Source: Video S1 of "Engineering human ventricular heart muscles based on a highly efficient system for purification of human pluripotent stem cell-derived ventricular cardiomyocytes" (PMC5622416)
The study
The authors use TALEN editing to insert a neomycin-resistance or EGFP marker after the MYL2 gene (ventricular myosin light chain 2) in human pluripotent stem cells, differentiate the cells into the cardiac lineage, and test the markers as a way of selecting ventricular cardiomyocytes for engineered heart tissue.

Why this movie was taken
It is part of the basic check of cardiac differentiation in the edited lines, before any drug selection or sorting. It shows a culture 8–9 days after the start of a modified 2D directed cardiac differentiation protocol. The text cites it for edited H7 embryonic stem cells; the caption says only human pluripotent stem cells, so the exact line and which marker it carries are unsure. Single panel, greyscale transmitted-light view with no evident fluorescent label. No stimulus or drug is mentioned. Frame interval, playback speed and scale are not given; many of the 310 frames are repeats (about 127 distinct).

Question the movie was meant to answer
At this stage of differentiation, what motion, if any, do the unstimulated cells show, where in the field, and with what timing?

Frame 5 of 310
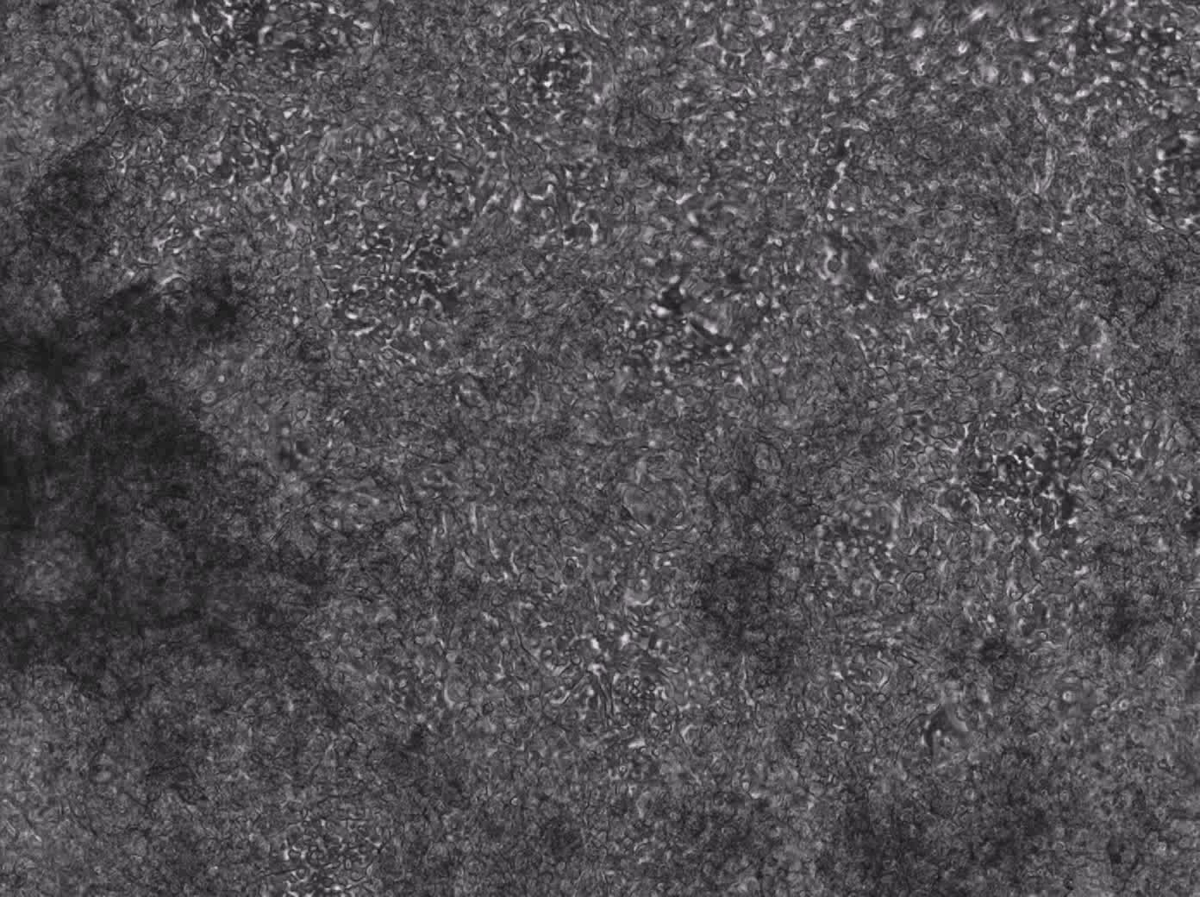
Human pluripotent stem cells, pushed through mesoderm toward the cardiac lineage, have built a crowded, confluent sheet that at day 8–9 probably mixes young cardiomyocytes with non-muscle cells. In this unlabelled view, refraction at cell edges and tissue thickness make the contrast: cell outlines are packed almost without gaps, and one side darkens into a broad mass where the cells have probably piled into a thicker layer. Scattered clusters with bright, sharply outlined borders suggest local differences in packing or height, but appearance alone cannot identify the myocytes.

In other hPSC cultures, early cardiomyocytes fire without a stimulus, because pacemaker currents and calcium cycling slowly depolarise a membrane poorly held at rest by weak IK1. Calcium then enters through L-type channels, releases more from internal stores and binds troponin, letting myosin pull on actin; gap junctions spread the signal, and calcium removal allows relaxation.

The movie asks whether this machinery already works here, and whether its activity is local or shared. Beating would show functional cardiac muscle, not ventricular identity, since MYL2 usually rises later. This single frame gives the sheet's structure but cannot say whether it is resting or contracting; later frames must be compared with it.

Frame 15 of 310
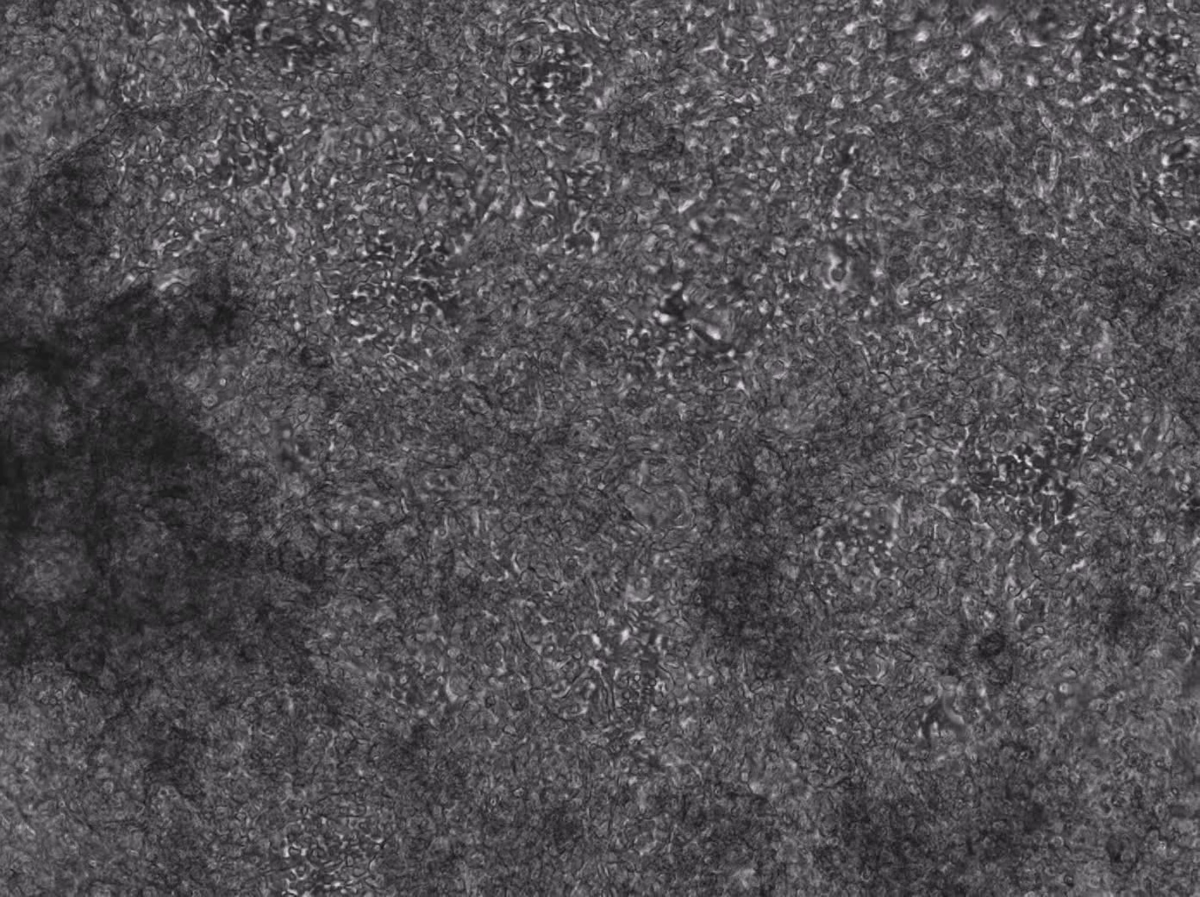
A zone of shortening is crossing the sheet, the first sign here that contractile machinery is probably working. The rounded cell upper right of the central cluster, and the cells around it, slide about half a cell width toward the bottom of the field, most of it early in the interval. Meanwhile the right margin and much of the lower edge are drawn the other way, toward the top. Tissue therefore converges on a compact zone, which shifts from the upper sheet into its lower half. Movement in opposite directions within one view excludes stage drift. The thick dark mass is displaced too, by less.

A zone that shortens and then moves on fits actomyosin force switched on by calcium as excitation passes from cell to cell, much better than crawling. Adhesions hand that force to neighbours, so cells ahead of the zone are probably pulled toward it before they shorten themselves, and moving cells need not all be myocytes. One passage does not establish rhythm, so spontaneous beating still needs a repeat.

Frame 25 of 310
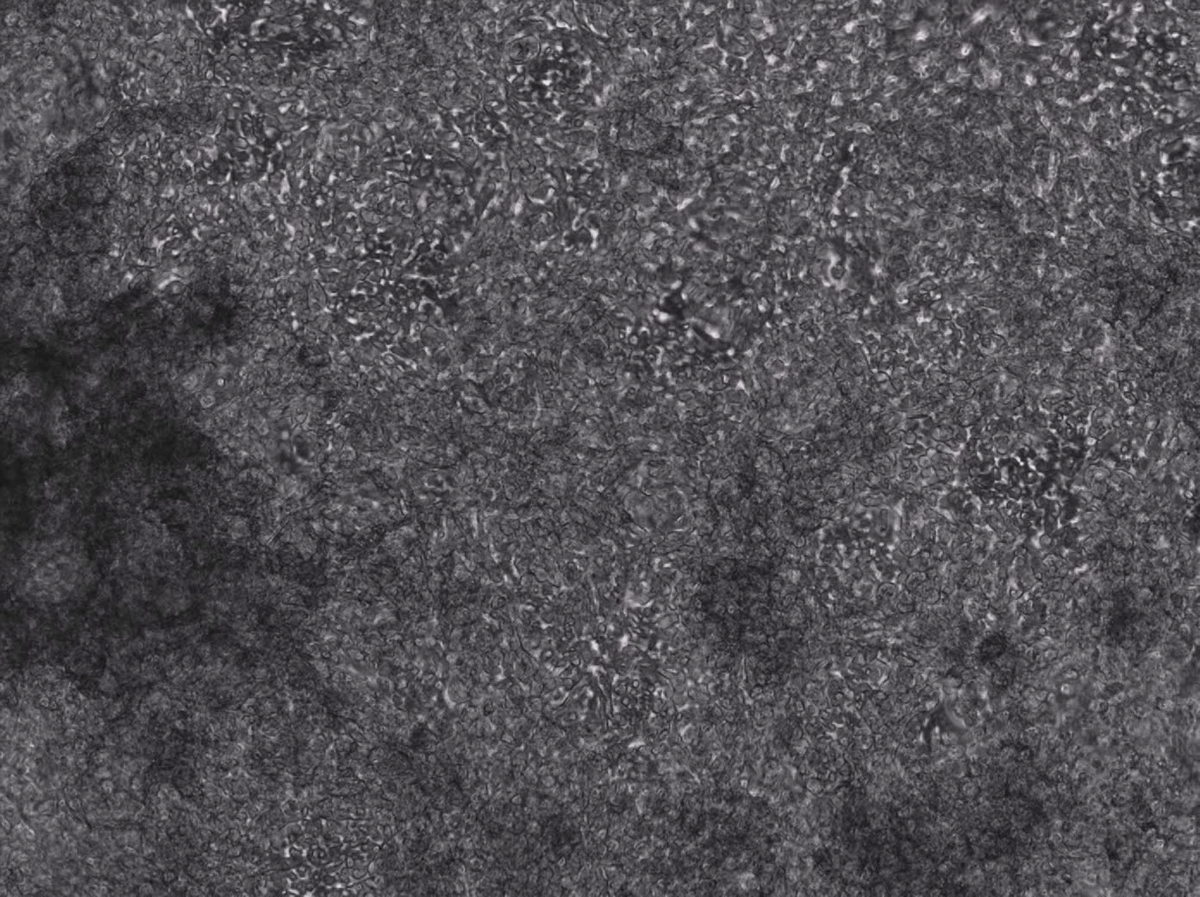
The shortening zone reaches the lowest part of the sheet while the tissue behind it lets go. The bright-edged cells in the lower centre slide a little under half a cell width toward the bottom of the field, and those at the right margin follow. Cells just above the small dark thickening move about half as far, so the tissue between is strained. In the upper sheet the rounded cell and its neighbours already drift back toward the top, while the lower right edge is still drawn upward, so different regions are at different stages of one cycle. The dark mass gives less than the lower centre, but it does move.

Behind the zone, calcium is probably pumped back into stores and out of the cell, cross-bridges detach, and stretched junctions and matrix lengthen the tissue again. The lower-centre slide is better read as shortening arriving there than as recoil, because it coincides with the zone. The stillness after the early move is one view repeated, so it says nothing about a diastolic pause.

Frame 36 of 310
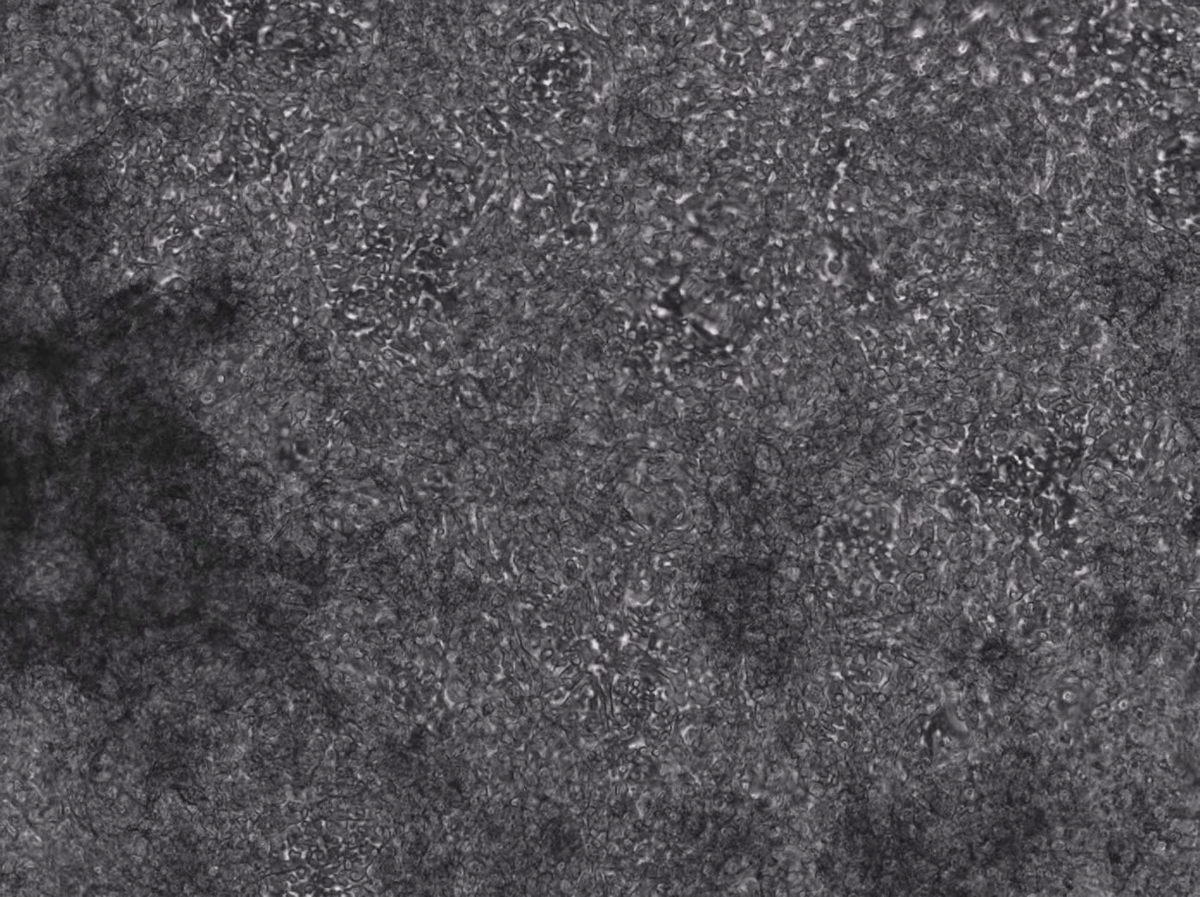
A second shortening begins at the upper left and spreads along the top of the sheet as the previous one leaves at the bottom. The bright-edged cluster between the dark mass and the upper middle, the central cluster and the rounded cell to its upper right are all drawn toward the top, by about a third of a cell width. Cells at the edge of the dark mass follow by about a fifth. The lower centre and right margin hardly move, so the upper sheet is stretched away from the lower. The upper-left cluster is therefore part of a broad upward pull, not a patch acting alone.

The same sequence returning with no known stimulus points to myocytes firing spontaneously, with the new excitation entering the view from the upper left. Cells ahead of the zone are probably dragged toward it through their junctions while their own calcium is still low. Whether the source is a pacemaking focus beyond the field, or excitation circulating back, cannot be seen. The quiet start is a repeated view, not rest.

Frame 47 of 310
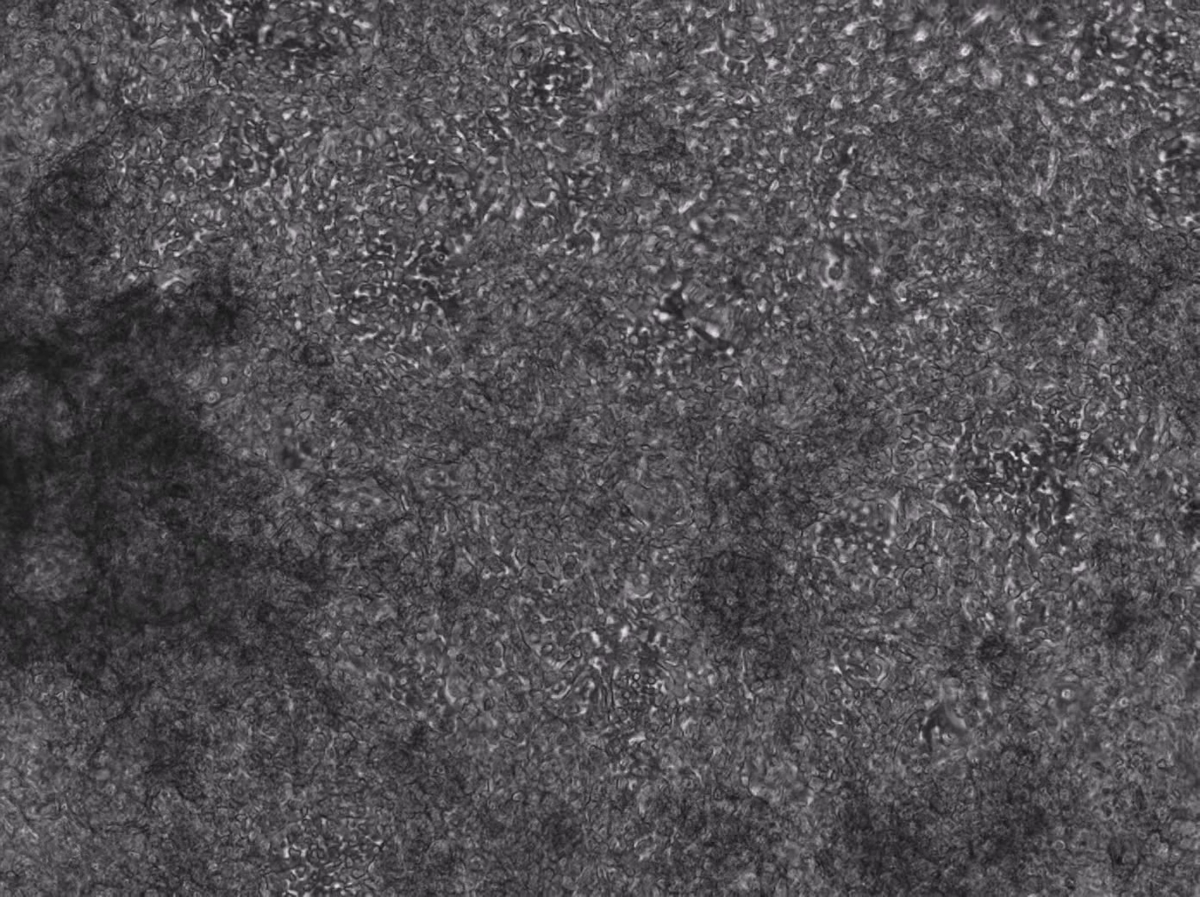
The shortening zone travels down through the upper middle of the sheet, and tissue on both sides closes on it. After a brief further rise toward the top, the rounded cell upper right of the central cluster and the bright-edged cells to its left slide about a third to half a cell width toward the bottom of the field; the central cluster follows less far. The patch below the central cluster, the lower centre and the right margin move the opposite way, toward the top, by up to a similar distance. The tissue between is compressed, and at the end of the interval the most shortened zone lies just below the central cluster.

The downward slide coincides with local shortening, so it is probably powered by active myosin here and just below, not by recoil alone. This repeats the convergence seen at the start of the movie, at about the same places, which strengthens the case for spontaneous, recurring excitation. Nothing below acts as a fixed anchor: the lower sheet is itself being pulled in. Gap-junction coupling is the likeliest way for the activity to advance, but motion alone cannot show it.

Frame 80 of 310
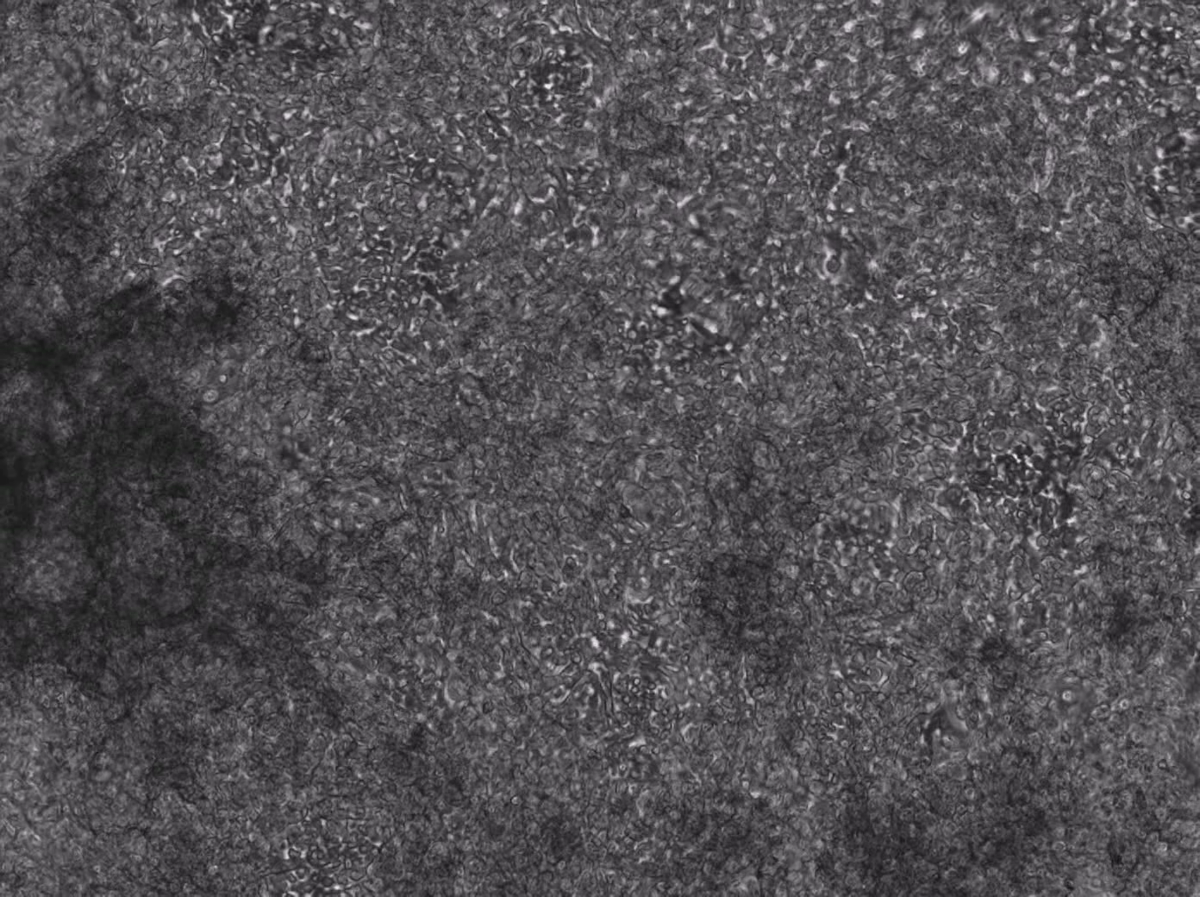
The sheet completes nearly one whole contraction cycle. The shortening zone moves from the middle of the sheet to the bottom, and a new one enters at the upper left and spreads along the top before the end of the interval. The rounded cell upper right of the central cluster first continues toward the bottom, then climbs slowly and ends more than a third of a cell width nearer the top, close to the highest point it reached before. The lower centre and right margin now lie low. The top and bottom of the sheet are thus out of step: one is shortened while the other is long.

That ordered delay argues against one simultaneous twitch and against independent patches, and fits excitation handed on through a coupled layer of myocytes. Probably each calcium transient engages myosin as the zone arrives, and calcium removal lets junctions, matrix and sarcomeric titin restore length behind it. Clusters keep their shapes and neighbours, so the strain is elastic; the real-time rate remains unknown.

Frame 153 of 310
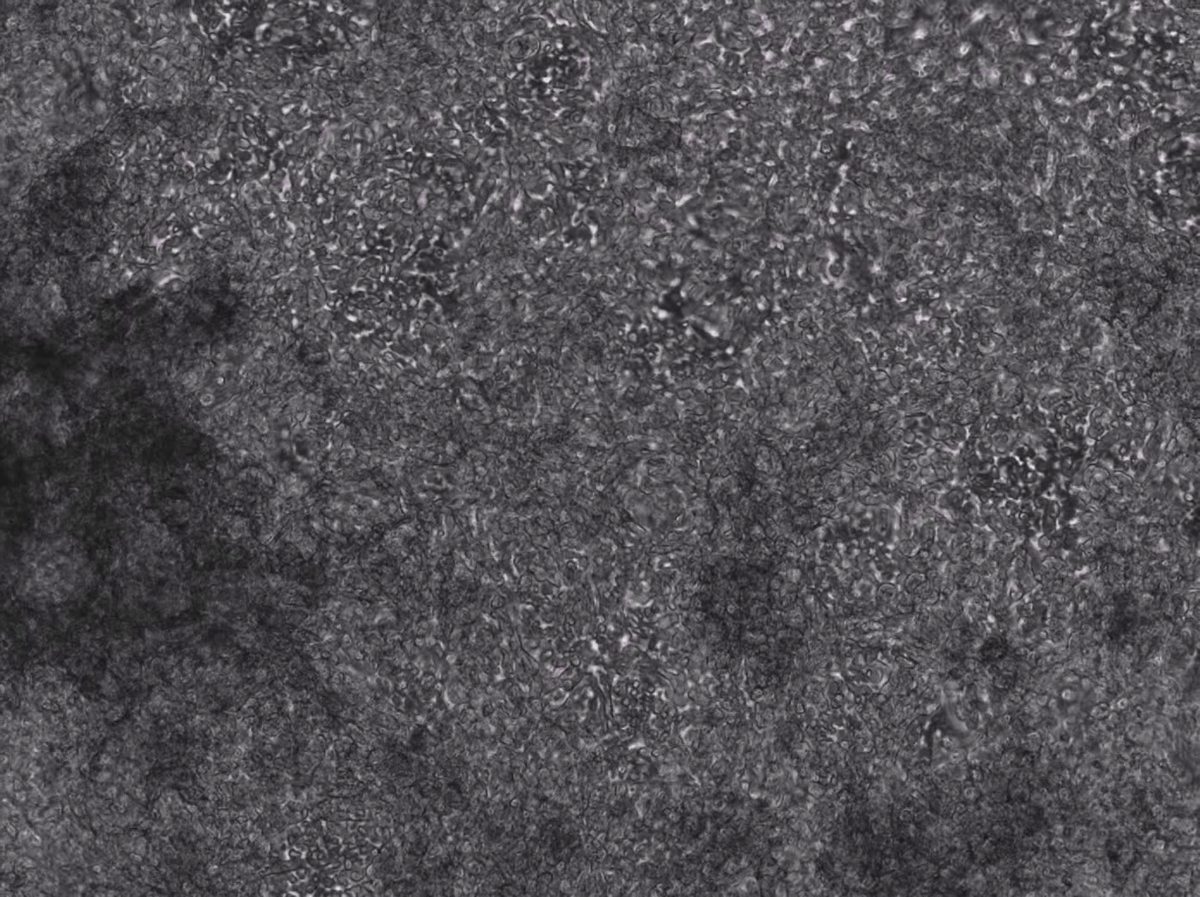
The sheet keeps beating regularly: nearly two more zones of shortening sweep from the upper left and top toward the bottom, at the same spacing as before. The rounded cell upper right of the central cluster begins near the top of its travel, drops, stays low, climbs to the top again, drops and is rising once more at the end. It spends only about a third of each cycle in the upper half of its path, so its excursion toward the top is the shorter phase. Clusters and the thick mass retain their outlines and contacts, so junctions and matrix withstand the repeated load.

The topmost position is not the moment this cell's own neighbourhood contracts. Local shortening peaks a few frames later, during the rapid slide toward the bottom. The upward excursion is therefore probably a pull from myocytes already contracting nearer the top, and the slide marks calcium-driven shortening arriving locally. The slower climb fits relaxation, then stretch by the next zone. Dragged neighbours would look much the same as myocytes, and nothing here identifies ventricular cells.

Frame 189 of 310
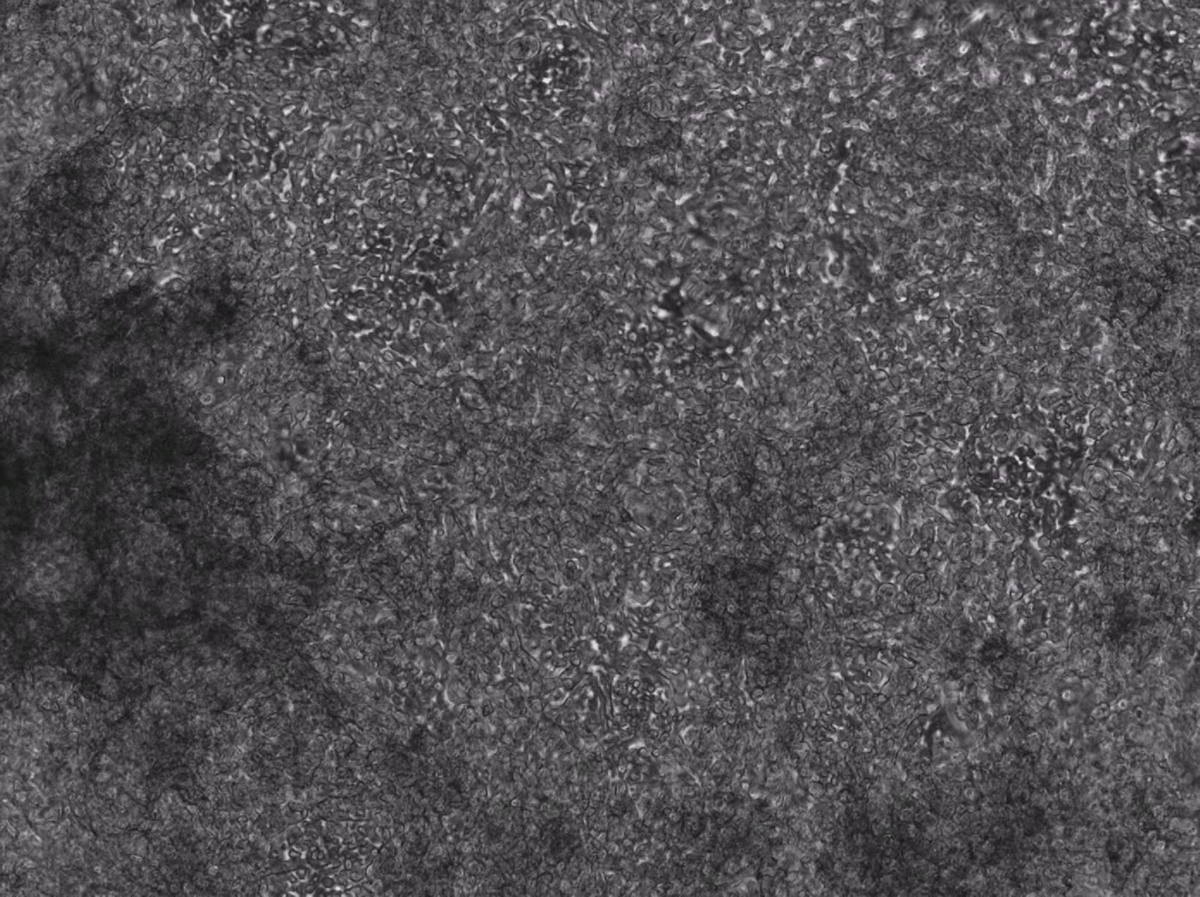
The sheet ends this interval at almost the same stage of contraction as it began, because about one full cycle has passed between. As one shortening zone leaves at the bottom, another gathers at the upper left and spreads along the top; it then crosses to the lower sheet, and the next is forming at the upper left by the end. The rounded cell upper right of the central cluster rises to the top of its path, slides to the bottom and climbs back to within a small fraction of a cell width of where it started. The lower centre runs through the same motion later. The clusters and the thick mass keep their neighbours.

Such close recovery after a whole beat means that myocytes load the layer within its elastic range, and that calcium removal and cross-bridge detachment keep pace with the rhythm. Crawling, progressive contracture or detachment would probably have left a net displacement. Some steady resting tension could persist unseen. Toward the end single views are held for several frames, so the motion looks stepped although the rhythm continues.

